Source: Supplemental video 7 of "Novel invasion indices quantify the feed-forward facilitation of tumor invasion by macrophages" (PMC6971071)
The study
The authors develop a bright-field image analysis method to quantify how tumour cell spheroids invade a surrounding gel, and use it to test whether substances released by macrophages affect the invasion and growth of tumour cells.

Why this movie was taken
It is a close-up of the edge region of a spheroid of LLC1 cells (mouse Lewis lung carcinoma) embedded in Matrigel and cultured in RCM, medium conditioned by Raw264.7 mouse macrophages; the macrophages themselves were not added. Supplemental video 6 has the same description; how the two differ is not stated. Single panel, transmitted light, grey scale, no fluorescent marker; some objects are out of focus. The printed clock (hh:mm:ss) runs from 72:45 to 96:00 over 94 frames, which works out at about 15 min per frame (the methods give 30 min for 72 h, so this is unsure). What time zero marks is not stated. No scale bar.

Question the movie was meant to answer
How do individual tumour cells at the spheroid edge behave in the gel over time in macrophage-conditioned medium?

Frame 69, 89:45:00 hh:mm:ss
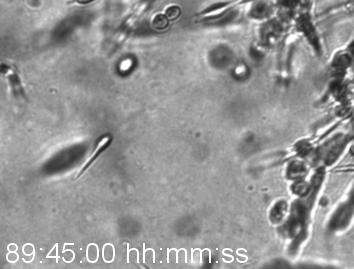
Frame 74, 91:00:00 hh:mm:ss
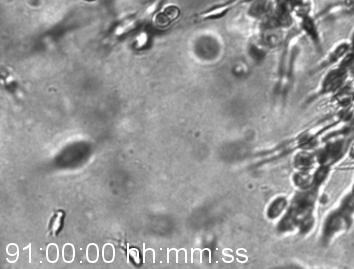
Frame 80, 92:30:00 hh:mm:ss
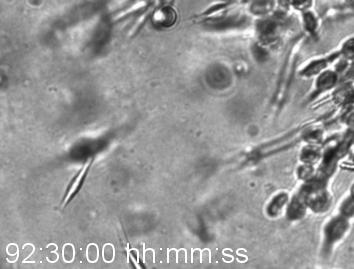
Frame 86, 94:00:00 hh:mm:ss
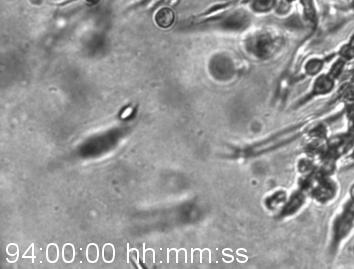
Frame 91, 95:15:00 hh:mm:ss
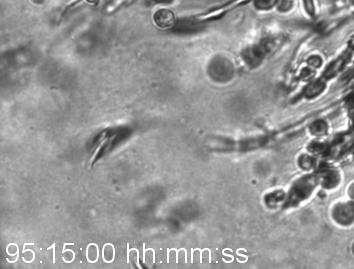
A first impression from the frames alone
Three rounded cells end as one visible outline: possible cell-in-cell event. Seen: two rounded daughters lie side by side for about 17 h, then their outlines overlap. The bright isolated cell reaches them at about frame 75. At frames 78-80 a bright body sits within or over a single ring. From about frame 83 to 94 only one round, internally structured outline remains, and I see no separate bright cell leaving. Established: weakly adherent epithelial tumour cells can invade one another (entosis), and tumour cells can also engulf dying neighbours. Inference: entosis or engulfment, in medium that otherwise promotes spreading, could explain both the lost outlines and the processless movement. Stacking along the viewing axis is the main alternative, and one focal plane cannot exclude it.

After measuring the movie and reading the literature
Two sister tumour cells become one outline
In one event, two sister tumour cells that had lain side by side in the gel for about 17 hours came to show one round outline large enough to hold both, while a third, bright cell only passed across them and left; what happened to the boundary between the sisters is not shown.

The first reader saw three round tumour cells end as one outline and suggested that one cell had entered or eaten another. Looking at every frame changes that story: at most two cells join, and they are sisters. This is one event, in one pair.

What is missing should be said first. There is a single focal plane, no nuclear or membrane label, no later frames, and I ran no control for how outline size changes with focus. The fate of the boundary between the sisters is therefore inferred.

The third, bright cell is a passer-by. Its centre can be followed from frame 73 to frame 86, across the left side of the ring and out of the top of the field (images). The bright body seen 'within' the ring at frames 78-80 is this cell crossing, probably at another depth.

A round mother divides between frames 5 and 6, and the two daughters stay in contact for about 17 hours. At frames 74-76 their outlines overlap and become one oval; from frame 83 to the end there is one nearly circular outline. The simplest dismissal is that one cell rolled behind the other. Size argues against it: each daughter has a radius of 7.2-8.2 pixels and the final body 9.8-10.3. Adding the daughters' volumes predicts 9.65-10.15; a hidden daughter predicts about 8. The outline is sharp in most late frames, though less so in frames 88-91.

Loss of the boundary, by fusion or very late reversal of division, fits best, but only at about one in three. Two cells pressed into a ball would look alike. One cell inside the other is possible: a crescent shows at frames 79-82 while the bright cell crosses, and small inner bumps return in frames 90 and 93. Turning of the pair, with some defocus, is not excluded.

Video 5 shows the same event with a clock 2 hours ahead and no later time. I found no second clear case in Video 6, and the complete-medium movie has too few free cells to test absence.

The source paper describes detached cells moving through channels and does not mention this. Sister cells failing to separate in spheroids have been filmed, late regression after detachment is known, and so is one daughter invading the other. What would be new is only the long delay and the setting.

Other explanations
1. Tight compaction: two intact sisters flatten into one sphere. For: same summed volume; a diagonal light/dark divide in f84-88 could be the contact face. Against: no steady cleft seen to f94. About 0.25.
2. Tilting along the viewing axis, with some defocus. For: the change takes about 3 frames, just as the bright cell squeezes past; outlines overlap in projection at f74-75; one focal plane; no focus control. Against: pure stacking predicts about 8 px, measured about 10; edge contrast in f83-87 and f92-94 does not drop; offset cells would look oval, axis ratio is 1.01-1.08. About 0.22.
3. One sister inside the other (entosis). For: volume addition is also expected; crescent in f79-82 and small inner bumps in f90 and f93. Against: the crescent coincides with the bright cell's crossing; no persistent inner outline, vacuole or crescent nucleus seen. About 0.13.
4. One sister leaves or dies and the other swells. Against: no debris or departing sister seen; needs near doubling of volume in a few hours. About 0.05.
5. Engulfment of the bright cell: excluded by its tracked exit.

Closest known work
Nearest: PMC5438690 (passages read): binucleated cells are more frequent in tumour spheroids; time-lapse shows two daughters moving, the axis rotating, and a single round cell forming because separation fails. Same: a sister pair becoming one round cell in 3D tumour culture. Differs: within about an hour (up to about 6 h of imaging) of anaphase, HeLa/Hek293, with nuclear markers; what is left as new is only the delay (about 17.5 h) and the setting (LLC1, detached, in Matrigel), in one unmarked event.
PMC6702736 (passages read): in detached fibroblasts the bridge can persist for many hours and some cells become binucleate by furrow regression after re-adhesion. Same: long-delayed regression is possible. Differs: fibroblasts in suspension.
PMC5505699 (passages read): entosis during or shortly after mitosis, including one daughter invading the other, also in MCF7 in 3D Matrigel. Same: sister-in-sister is known. Differs: tied to mitosis, with membrane and DNA proof.
PMC3534062 (passages read): ties tumour cell fusion and polyploidy to invasiveness and mentions invasion between daughter cells; no filmed event found.
PMC6721694 (listing only): polyploid cancer cells by cytokinesis failure and fusion under heat stress.
LLC1 entosis or fusion search: no direct case among the results.

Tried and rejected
Three-cell merger: rejected, bright cell tracked out of the field. Simple circle fitting for daughters: unstable, replaced by traced outlines. Whole-field template matching of main to Video 5 at first gave no consistent position; high-pass matching at fine scales did. Video 5's last frame as a later time point: rejected, clock offset by 2 h. Bright doublet as a second merger: rejected because of defocus and re-elongation. Video 6 dumbbell cell as a repeat: origin not shown. Persistent ring-in-ring: no stable ring by eye after f83, small profile bumps remain. Size-against-focus control: not run.

